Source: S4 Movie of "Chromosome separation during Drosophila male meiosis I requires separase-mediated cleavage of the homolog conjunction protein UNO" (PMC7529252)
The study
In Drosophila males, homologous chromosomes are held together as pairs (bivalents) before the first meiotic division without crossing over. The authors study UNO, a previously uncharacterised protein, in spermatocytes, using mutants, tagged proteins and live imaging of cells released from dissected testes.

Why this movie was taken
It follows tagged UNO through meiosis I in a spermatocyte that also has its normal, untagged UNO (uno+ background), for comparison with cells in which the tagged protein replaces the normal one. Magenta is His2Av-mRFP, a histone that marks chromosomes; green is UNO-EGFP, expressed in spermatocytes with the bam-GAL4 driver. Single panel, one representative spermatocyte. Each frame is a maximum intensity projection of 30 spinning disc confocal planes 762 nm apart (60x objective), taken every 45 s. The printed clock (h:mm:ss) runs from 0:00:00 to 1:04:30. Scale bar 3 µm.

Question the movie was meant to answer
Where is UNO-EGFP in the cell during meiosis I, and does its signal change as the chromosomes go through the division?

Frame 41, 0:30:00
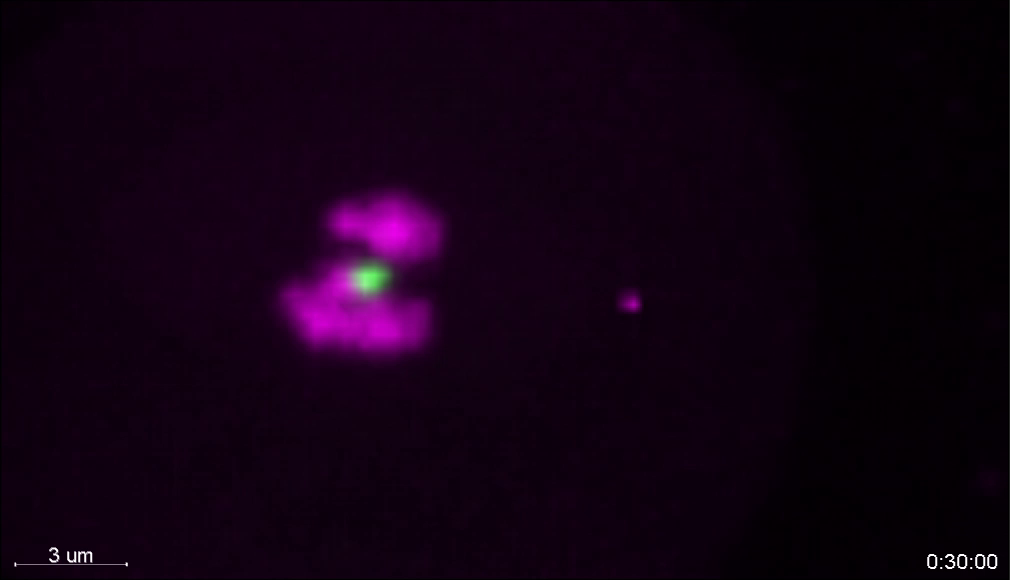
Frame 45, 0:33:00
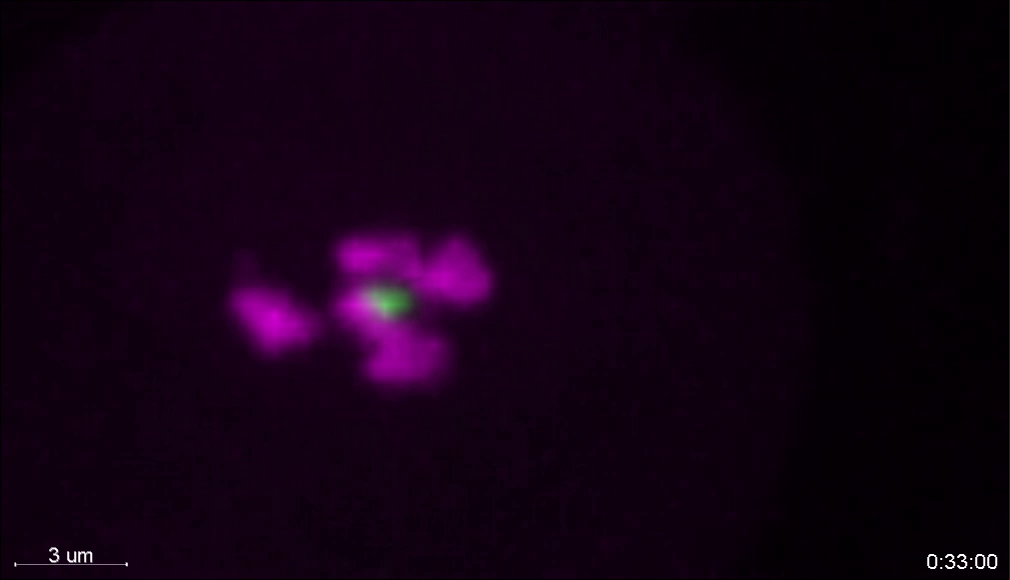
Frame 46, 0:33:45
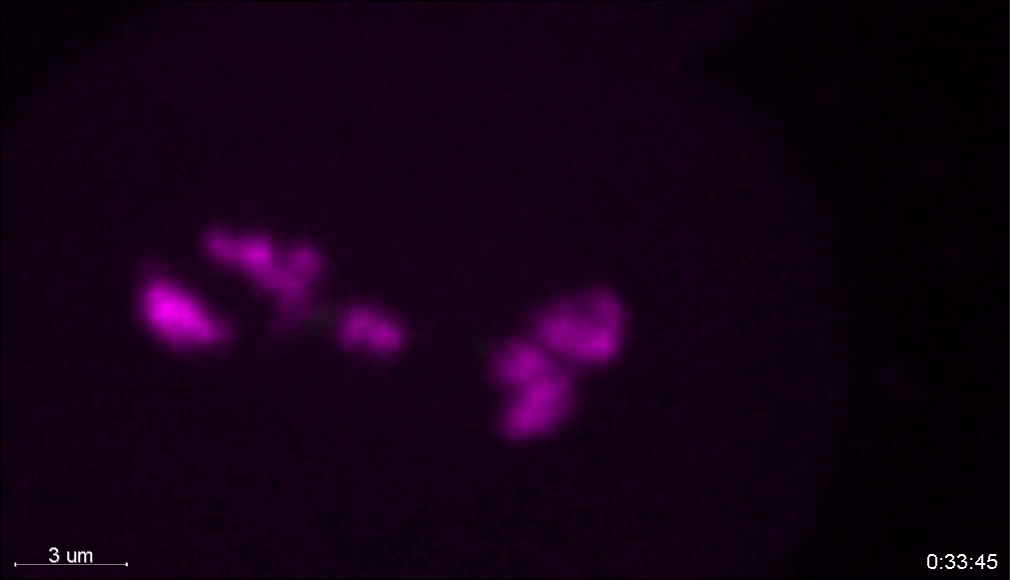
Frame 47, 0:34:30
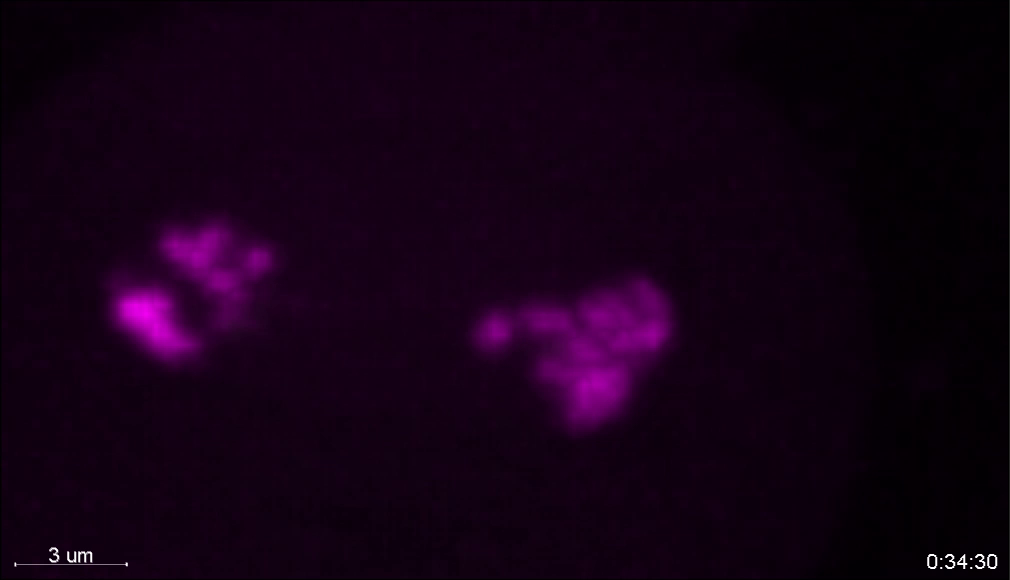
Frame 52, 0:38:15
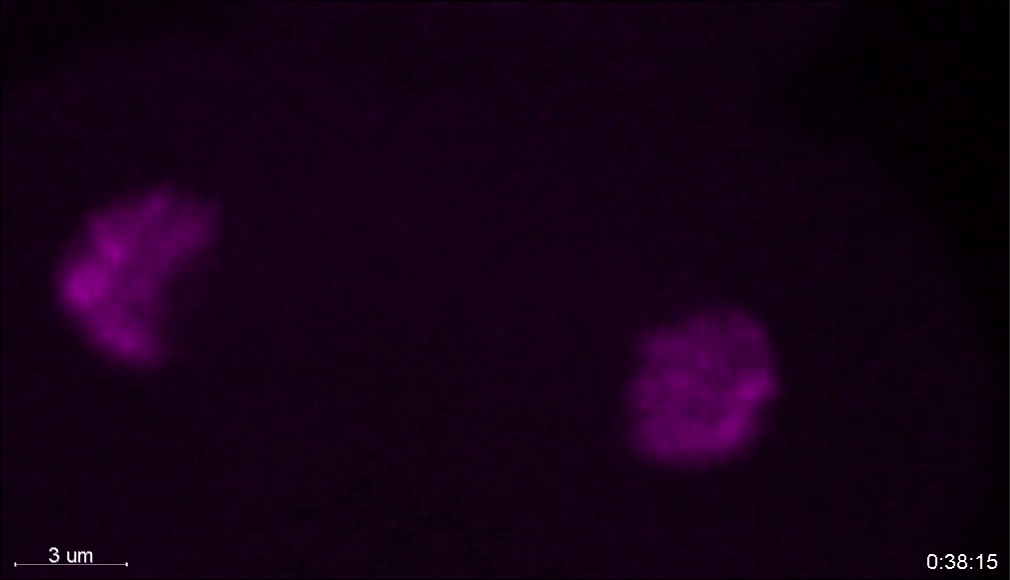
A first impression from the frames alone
Autosomes part while most of the bright UNO focus remains. Frames: at 0:33:00 autosomal homologs are separating, while the UNO focus has lost only about a fifth of its signal and X and Y are not visibly apart. By 0:33:45 only about 5% of peak is left. Inference: one trigger may clear a tiny autosomal store before a large sex-chromosome store, so the amount of linker would set the order of separation. Autosomal linkage could also depend on other proteins or be released separately. The repeated image at 0:32:15 limits the timing.

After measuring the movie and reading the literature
Sex chromosomes separate after other pairs, as published
In a dividing fly sperm-forming cell the non-sex chromosome pairs begin to pull apart while most of the pairing protein UNO is still on the X-Y pair; the paper already plots and states this, and whether the amount of UNO sets the order remains untested.

The test that the mechanism needs, changing UNO dose and watching the order, has not been done in anything I read, and the nearest comparison I could make came out inconsistent. The observation itself is sound and already published.

In this one cell, at clock 0:33:00, the UNO focus joining X and Y keeps 80% of the signal of the preceding image, a fall about four times the frame-to-frame scatter, while one chromosome mass has detached. The opposite autosomal mass still touches its neighbour, so this may be partly late stretching rather than completed separation. In the next image 4% is left, as faint remnants between the two sex chromosomes, the last to move.

The movie clock is unreliable here. Fourteen frames repeat their predecessor. By eye, S7A Fig shows the same cell: its 0:32:15 panel is the movie's 0:33:00 image, its 0:33:00 panel with a dim focus is absent from the movie, and its 0:35:15 panel is the movie's 0:34:30 image. The apparent 45-second collapse is an effect of missing frames.

The order is clear in two of three other movies with cleavable protein, S2 and S5, and equivocal in S3. In S7B, 14 of 14 cells keep roughly two thirds or more of XY UNO when autosomes start rapid movement (hand reading). The paper says XY separation lags slightly, and the S7D legend calls delayed XY splitting characteristic.

The cause is inferred. The same lab suspected in 2016 that the very large XY store of MNM and SNM is cleared more slowly, making XY last (PMC4847790), and later measured autosomal UNO at 1-4% of XY (PMC9612826). In 20 cells with both non-cleavable and normal UNO, XY consistently failed to separate while large autosomes usually parted. That fits less linker, but also weaker or differently built linkage, or spindle pulling.

Evidence against a simple dose rule: across published curves, a brighter XY focus lagged longer in six uno+ cells (rho 0.83, p 0.04) but not in eight uno null cells (rho -0.18), pooled p 0.08. Under separase depletion my measure still lost about a fifth of the focus, and chromatin was partly drawn apart, so pulling may contribute. A separate release signal is not excluded, as no chromosome-bound separase sensor was used.

Conclusion: a real order, plotted in the source paper, with a cause already proposed in print and still undecided. The only by-product is the warning about the S4 Movie clock.

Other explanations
(1) Linkage of different strength or make-up (TEF on autosomes, rDNA repeats and oligomers on XY) rather than amount: 0.25 as main cause. For: TEF need is autosome-specific; authors list such options. Against: UNO cleavage is needed for all bivalents. Not separable from amount with these data.
(2) Spindle pulling tears weak autosomal links before full cleavage: 0.2 as main cause. For: non-cleavable autosomal dots stretch and large autosomes still part in uno+; under separase depletion in S6 the chromatin is drawn out, and at frame 55 a gap is visible between two groups while the focus persists. Against: non-cleavable UNO without normal UNO blocks autosomes too. 
(3) Separate release signal or local separase activity for autosomes: 0.1; no separase sensor on chromosomes was used, so not excluded. 
(4) Artefact of repeated/missing frames or projection: unlikely for the order, given S5 at 10 s and S7B,D; true for the apparent 45 s collapse.

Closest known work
Nearest: PMC7529252 (source; opened) reports and plots the same order. 
PMC4847790 (2016, same lab; opened passages) gives the first reader's inference for MNM/SNM: they 'suspect' that inactivating the very high amounts on the XY dot might be slower than removing the far less concentrated autosomal material, so XY 'might be the last to separate'. Differs: MNM/SNM not UNO; a conjecture. 
PMC9612826 (opened passages): autosomal UNO 1-4% of XY; order not addressed in those passages. 
PMC9767379, PMC7529219, PMC6538143, PMC5957430: opened passages; no order by amount found. 
Left as new: nothing biological; only the note that the S4 Movie clock lacks an image shown in S7A.

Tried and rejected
First tracking pass locked on the scale bar after frame 45; discarded, repeated with annotations masked. Reading frames 45 to 46 as one 45 s step: rejected after matching S7A. Dose test over S7B cells: positive in 6 uno+ cells, absent in 8 uno null cells, pooled p 0.08; hand-read values, arbitrary units; not counted as support. Autosomal UNO in this movie: no separate autosomal focus stood out at 10x display, so its loss could not be timed here. S6: my focus measure fell from about 208,000 to about 164,000 by frames 57-63 and then stayed near 163,000-180,000, so about a fifth was lost even with separase depleted; bleaching, focus or residual separase are not separated. The S6 first-25-frame baseline is invalid because the tracked area was cropped. S3 was first counted as a clear repeat and is now equivocal. Frame 41 chromatin extent is inflated by debris.

